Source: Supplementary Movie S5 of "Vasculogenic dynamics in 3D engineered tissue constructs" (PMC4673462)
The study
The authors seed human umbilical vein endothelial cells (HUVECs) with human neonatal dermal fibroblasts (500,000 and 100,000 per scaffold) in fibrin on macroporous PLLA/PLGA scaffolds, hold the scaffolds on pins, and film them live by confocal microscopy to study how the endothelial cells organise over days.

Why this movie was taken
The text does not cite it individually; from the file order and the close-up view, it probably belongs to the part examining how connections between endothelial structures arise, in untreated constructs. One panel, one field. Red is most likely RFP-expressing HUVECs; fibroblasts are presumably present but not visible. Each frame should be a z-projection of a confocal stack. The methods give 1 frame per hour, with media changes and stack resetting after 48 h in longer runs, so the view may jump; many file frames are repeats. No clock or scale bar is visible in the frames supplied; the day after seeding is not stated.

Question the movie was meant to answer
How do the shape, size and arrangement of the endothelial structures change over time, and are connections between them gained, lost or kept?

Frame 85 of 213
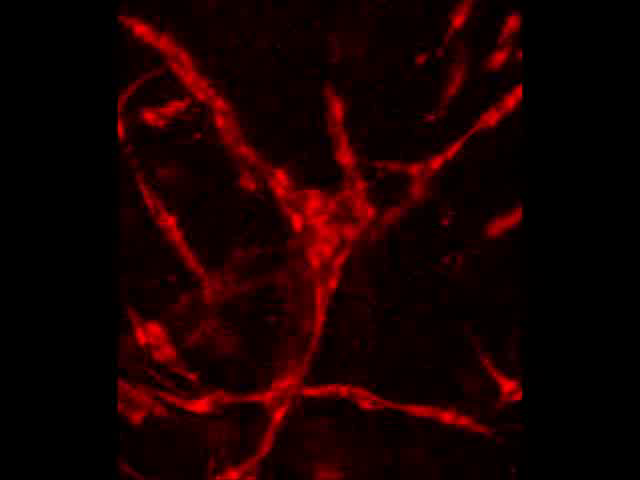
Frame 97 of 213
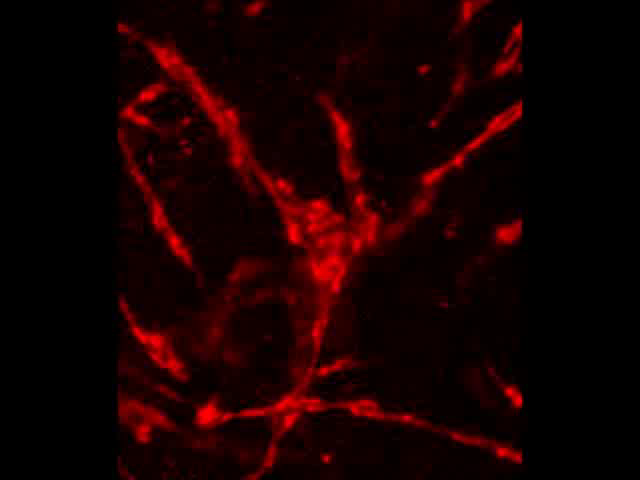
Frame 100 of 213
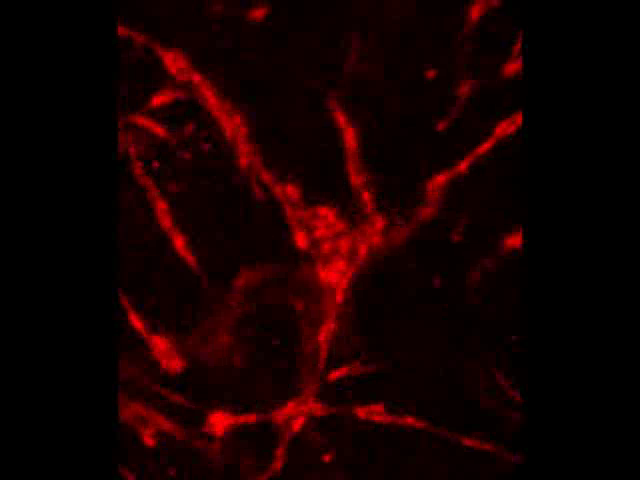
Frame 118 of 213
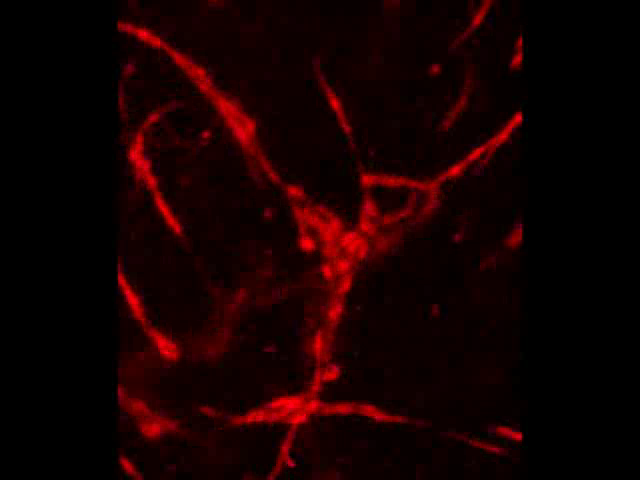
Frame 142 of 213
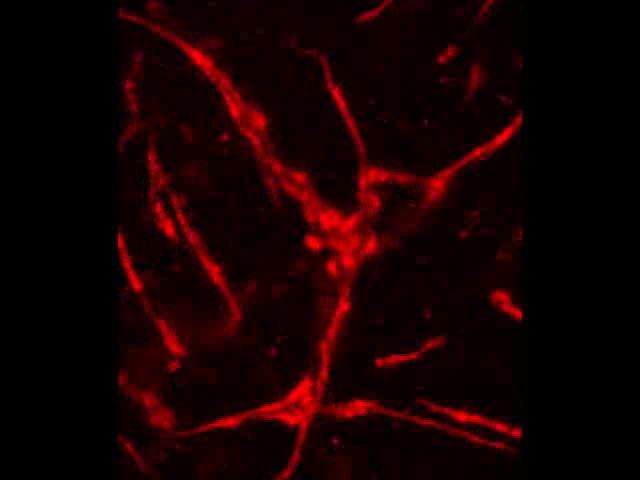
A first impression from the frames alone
Lost links are remade along nearly the same routes, suggesting path memory in the gel. Seen: the long strand's arch is present at about 85-121, is given up by about 142, and a similar arch is present again from about 157. The flank cell's cross-strand is lost and regrown several times between roughly the same two places. The remote strand repeatedly parts from and rejoins the foot along one line. Inference: cells may leave aligned fibrin, deposited matrix, proteolysed channels or unresolved membrane threads that guide the next attempt. Persistent endpoints with straight paths between them could give the same recurrence without memory.

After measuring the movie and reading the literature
Broken endothelial links return between the same anchors
In one film of human blood-vessel cells in a gel, three thin links broke and came back, but only one was measured to return on its old line, a nearly straight one between two lasting structures, while the one curved link came back by a partly different route, so nothing here shows that the gel remembers the path.

What cannot be tested comes first. The film carries one endothelial label and no matrix, fibroblast or membrane marker, so the cause of any regrowth is open, and I did not run randomised paths.

What is seen: three links in one field gave seven candidate losses. Three of seven are clear interruptions; the rest are dimmings, bridged gaps or unresolved. Routes could be measured for two of the three. One of two returned on nearly the same line.

That one is the cross-strand. It falls to blank level over f88-100 and is back at f103. Its height returns within about 1 px in local registration with the strand masked or 3 px in the whole field, roughly 2-4 um by the bar of Fig. 4B. At f91 and f94 nothing exceeds noise; weak signal lies on the line at f88, f97 and f100. The earlier strand came from the arm side and the later one was bright at the spike side, which a gel track could explain. But the strand is nearly straight and its spike and arm persist, so fixed ends explain it equally well.

The arch is the only curved link, and it is the informative one. Its near half overlaps the old route (1.5-4.2 px), but its far half is 4-10 px off and its end 8.5-17 px off. It arrives at 30-35 degrees instead of nearly flat. It is no nearer the old path than a straight chord in two registrations and 0.5 px nearer in a third; this test is weak because the new link is nearly straight. Another faint process lies at the knee during the gap, so cell guidance is possible.

The foot link parts and rejoins early with a new horizontal piece. A later gap has a dim bridge in some images only, and a second strand joins by f181. Registration failed there, so no distance is given.

None of five other movies showed a clear case, but only S6 was viewed at every distinct image.

The source paper shows this field in Fig. 4B as cluster thinning with stable junctions, and describes no loss and return in what I read. Reuse of empty vessel sleeves is known and disputed in vivo.

Conclusion: loss and return is partly confirmed; path memory is not supported. Lasting anchors suffice for the straight link, but that cause is inferred.

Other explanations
Not mutually exclusive.
1. A thread that never broke, too dim for the projection (about 40% for the cross-strand gap). For: on-line residue at f88, f97, f100; dim bridge in the foot strand at f112-115. Against: nothing above noise at f91 and f94; residue at f97-100 may be regrowth.
2. A track in the gel: aligned fibrin, deposited matrix or a channel (about 15%). For: cross-strand line returns; near half of the arch overlaps; second foot-region strand runs beside the first. Against: arch far half and landing point differ. Untested: no matrix imaged over time.
3. Guidance by another cell (about 30% for the arch). For: hooked process at f139-154 met by the tip near f157-163. Against: contact in depth is not resolvable in a projection; fibroblasts are unseen.
4. Imaging artefact: focus, stack reset, compression (about 10% for the cross-strand gap). For: steps up to about 9 px in this stretch, visible codec blocks. Against: spike and arm stay bright while only the strand vanishes.

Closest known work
Nearest opened: PMC6863948 (passages): rat cornea, empty collagen IV sleeves of regressed vessels were not reused after 30 days of inhibition; cites Mancuso 2006 for reuse in tumours after 7 days. Same: whether lost vessels return on old routes. Differs: in vivo, weeks, matrix imaged.
PMC8080572 (passages): review giving both sides, with re-formed fibronectin as a scaffold in retina.
Left as new: one observation, a thin strand in a fibrin construct lost for five images and regrown on nearly the same line; no mechanism.
Listing only, not opened: PMC3738846 (model of matrix-guided endothelial migration), PMC2711623 (strain-stiffening fibrin lets cells sense distant neighbours), PMC6045577 (intravital sprout fusion and pruning). Vascular guidance tunnels are recalled from memory; my search did not retrieve that paper, so this is a lead, not a test.

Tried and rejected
Raw coordinates: the field moves by tens of px; they put f124 and f166 arch paths only 4.8 px apart, which would favour a repeat, but this is uncorrected for drift. Bright speck as gel reference: depth unknown, moves relative to other registrations; gives the largest disagreement (about 22 px). Whole field for the arch: differs from local registration by about 10-13 px, local preferred. Foot: its cumulative registration disagrees with the whole field by about 35-64 px, so no foot route distance is claimed. The f169-184 cross-strand shift (y 179 to 182-188) suggests a link following its nodes, but cumulative and direct registration differ by several px there, so it is not used. The averaged gap image has a small peak on the line, which single images place mainly in f97-100. Cross-strand readings after about f187 are confounded by the nearby arm. Randomised paths and other movies' routes were not tested.

